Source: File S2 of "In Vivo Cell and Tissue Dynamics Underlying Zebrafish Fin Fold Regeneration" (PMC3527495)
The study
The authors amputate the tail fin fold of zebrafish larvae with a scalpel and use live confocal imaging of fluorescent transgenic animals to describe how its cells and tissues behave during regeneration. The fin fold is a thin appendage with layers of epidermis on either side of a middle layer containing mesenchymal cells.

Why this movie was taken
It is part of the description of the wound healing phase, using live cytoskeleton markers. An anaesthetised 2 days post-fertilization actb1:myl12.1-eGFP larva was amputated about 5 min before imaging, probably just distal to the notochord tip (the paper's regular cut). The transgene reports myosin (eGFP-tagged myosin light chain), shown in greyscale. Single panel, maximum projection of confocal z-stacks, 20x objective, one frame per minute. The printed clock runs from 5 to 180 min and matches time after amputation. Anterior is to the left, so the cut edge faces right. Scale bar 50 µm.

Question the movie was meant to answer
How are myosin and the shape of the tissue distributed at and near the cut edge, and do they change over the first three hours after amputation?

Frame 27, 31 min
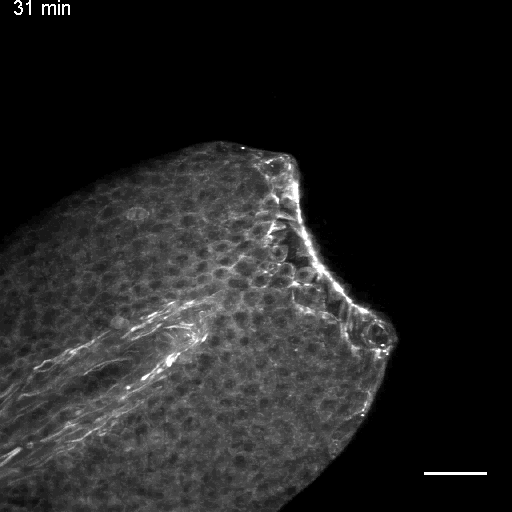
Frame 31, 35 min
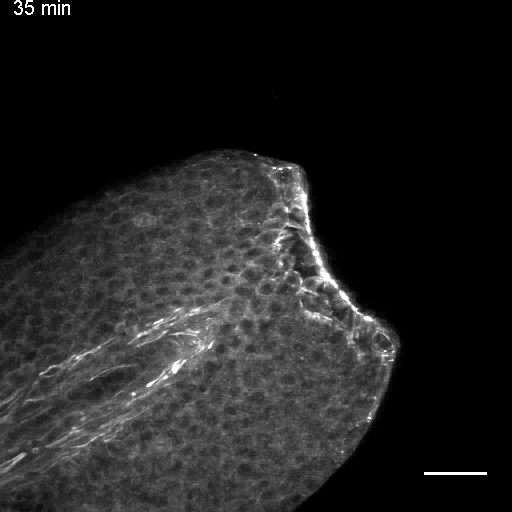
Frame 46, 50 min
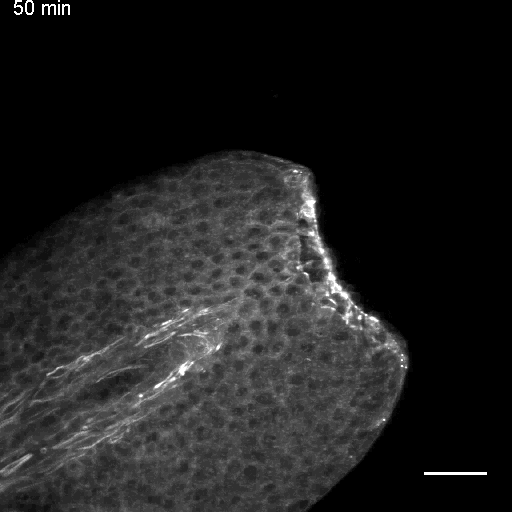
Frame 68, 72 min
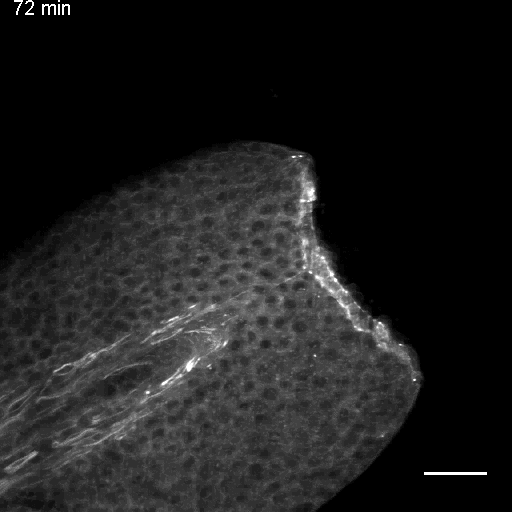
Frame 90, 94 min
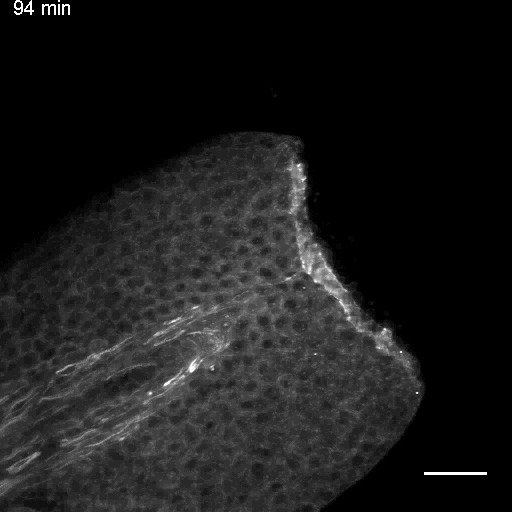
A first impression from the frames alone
The stump starts to re-widen when the inner epidermal border rejoins the margin. Seen: the corners stay about 160-165 µm apart until about 50 min. They then separate, with the clearer widening around and after 60-72 min, just as the dark slit closes (gone by about 65 min) and the single cable becomes a two-edged band. Enrichment of margin myosin over the epidermis falls little afterwards. Inference: contact between the inner sheet and the edge cells may switch off contractility, or transfer load to the rejoined layer. That would be a closure-triggered release, distinct from slow decay of the cable. Coincidence in one larva is not causation.

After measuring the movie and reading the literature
Fin stump re-widens before its gap closes
After a zebrafish fin is cut, the stump narrows and then widens again, but in the one larva where both could be timed the turn came at about 41 minutes, with much of the inner gap still open, so complete closure is unlikely to be the switch; the paper already reports the later relaxation, and its cause remains untested.

Tests missing: no movie measures tension, delays closure or marks the two epidermal layers, and the movies most like this one stop at 59 min. Cause is therefore untested, and the timing claim rests on one larva.

The cut fin fold shrinks across its width and then opens again. That is real. The corners stand about 250 µm apart at 5 min, reach about 150 µm at 41 min and return to about 225 µm by 3 h. Patch tracking, without an outline, gives the same course.

The timing is not as described. The corners creep inwards until about 40 min, then turn (break 40.5 min, bootstrap 39.5-42); other thresholds and seeds give 40-45.5 min. At the turn half of the dark slit remains by one detector, and 75-90% of its dorsal and middle part by another; it goes at 49-59 min. In 1 of 1 larva where both can be timed, widening leads complete closure by some 8-20 min, which meets the first reader's own refutation criterion.

Other movies agree only in part. Narrowing ends at about 40-49 min in 3 of 3 larvae filmed from 5 min, in the catenin larva with its hole still open. But that larva does not clearly re-widen by 59 min and the actin larva gains only 2-3 µm. A fourth, filmed from 30 min, is already widening. Marked re-widening is thus seen in 2 of 4, and a fixed clock is not shown.

I tested the obvious alternative, that the cable weakens first. It came out against it: the margin myosin peak is flat from 30 to 45 min and falls at 48-60 min, after the turn and as the last slit closes. In the other two larvae the actin or catenin peak declines without marked widening. Total margin myosin barely changes. So loss of the sharp cable may be linked to closure, but neither it nor complete closure precedes the turn. The ventral slit goes near the turn, and widening may quicken from 0.74 to 1.08 µm/min near 60 min, so local release remains possible, though weakly supported.

The source paper already says that after closure at 1 hpa the cable is lost and the tissue relaxes over 1-3 h, citing this movie. Figures 1 and 2 give no curve. What is left as new is a small correction of timing: the turn precedes complete closure in this larva. Related papers describe the contraction and the two-layer response, not this timing, in the passages read.

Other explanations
1. Complete closure triggers release (the reader's idea), about 10%. For: the sharp myosin peak falls at 48-60 min, as the last slit goes, and widening may quicken near 60 min. Against: the turn is 8-20 min earlier; S3's hole nearly closes without re-widening by 59 min. Closure-linked cable loss after the turn is not excluded.
2. Local, zipper-like release, ventral rejoining first, about 15%. For: ventral slit lost by 37-43 min with stricter cut-offs, near the turn; ventral myosin falls early. Against: one larva, threshold-dependent, weak second break, same test not possible elsewhere.
3. Cable decay alone drives the turn, about 12%. For: myosin and width both relax over hours, and early decay is seen in one measure. Against: a check, as above.
4. Growth or spreading, about 8%. Paper Fig. 3 plots average tissue velocity 1.4-1.5 µm/h at 1-6 hpa; corners separate at about 0.7-1.1 µm/min, far faster.
5. Tilt, flattening, mounting or segmentation, about 10%. For: projections, bleaching, early tail movement, unusable deep optical flow. Against: outline and tracking agree; proximal width is steady in S1, though not shown in the main movie.

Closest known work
PMC3527495 (opened, source, nearest): same larva; reports relaxation at 1-3 hpa after closure and cable loss. Left as new: only the minute-scale timing, with the turn at about 41 min before complete closure, in one larva.
PMC9828577 (opened at passages): larval fin fold, wound contraction in the first 10 min measured as fin width; no re-widening in the passages read.
PMC7721437 (opened at passages): citing Gault 2014, basal cells migrate while the superficial layer contracts as a purse string; same two-layer behaviour, no later widening in the passages read.
PMC3820245 (opened at passages): Xenopus wounds have an early ERK/myosin contraction phase then a PI3K migration/zippering phase; similar early end to contraction before closure, different tissue, no stump re-widening in the passages read.
PMC3994776: abstract opening only, cell shape changes behind the wound edge.

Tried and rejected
My first reading, that the turn follows weakening of the sharp myosin peak, is withdrawn as a leading cause: the peak is flat across the turn and falls afterwards. Automatic hull chords in S1 and S3 failed on halos and debris and were replaced by patch tracking. Deep optical-flow rows jumped at 56-61 and 86-91 min; not used. The slit detector gave false edge 'slits' late as the image dimmed; only times before 70 min are used. Distance-mask myosin is quantised by 8-bit levels, so small changes are not interpreted. 'Flat until 50 min' rejected: a line fits much worse than a break at 40.5 min.

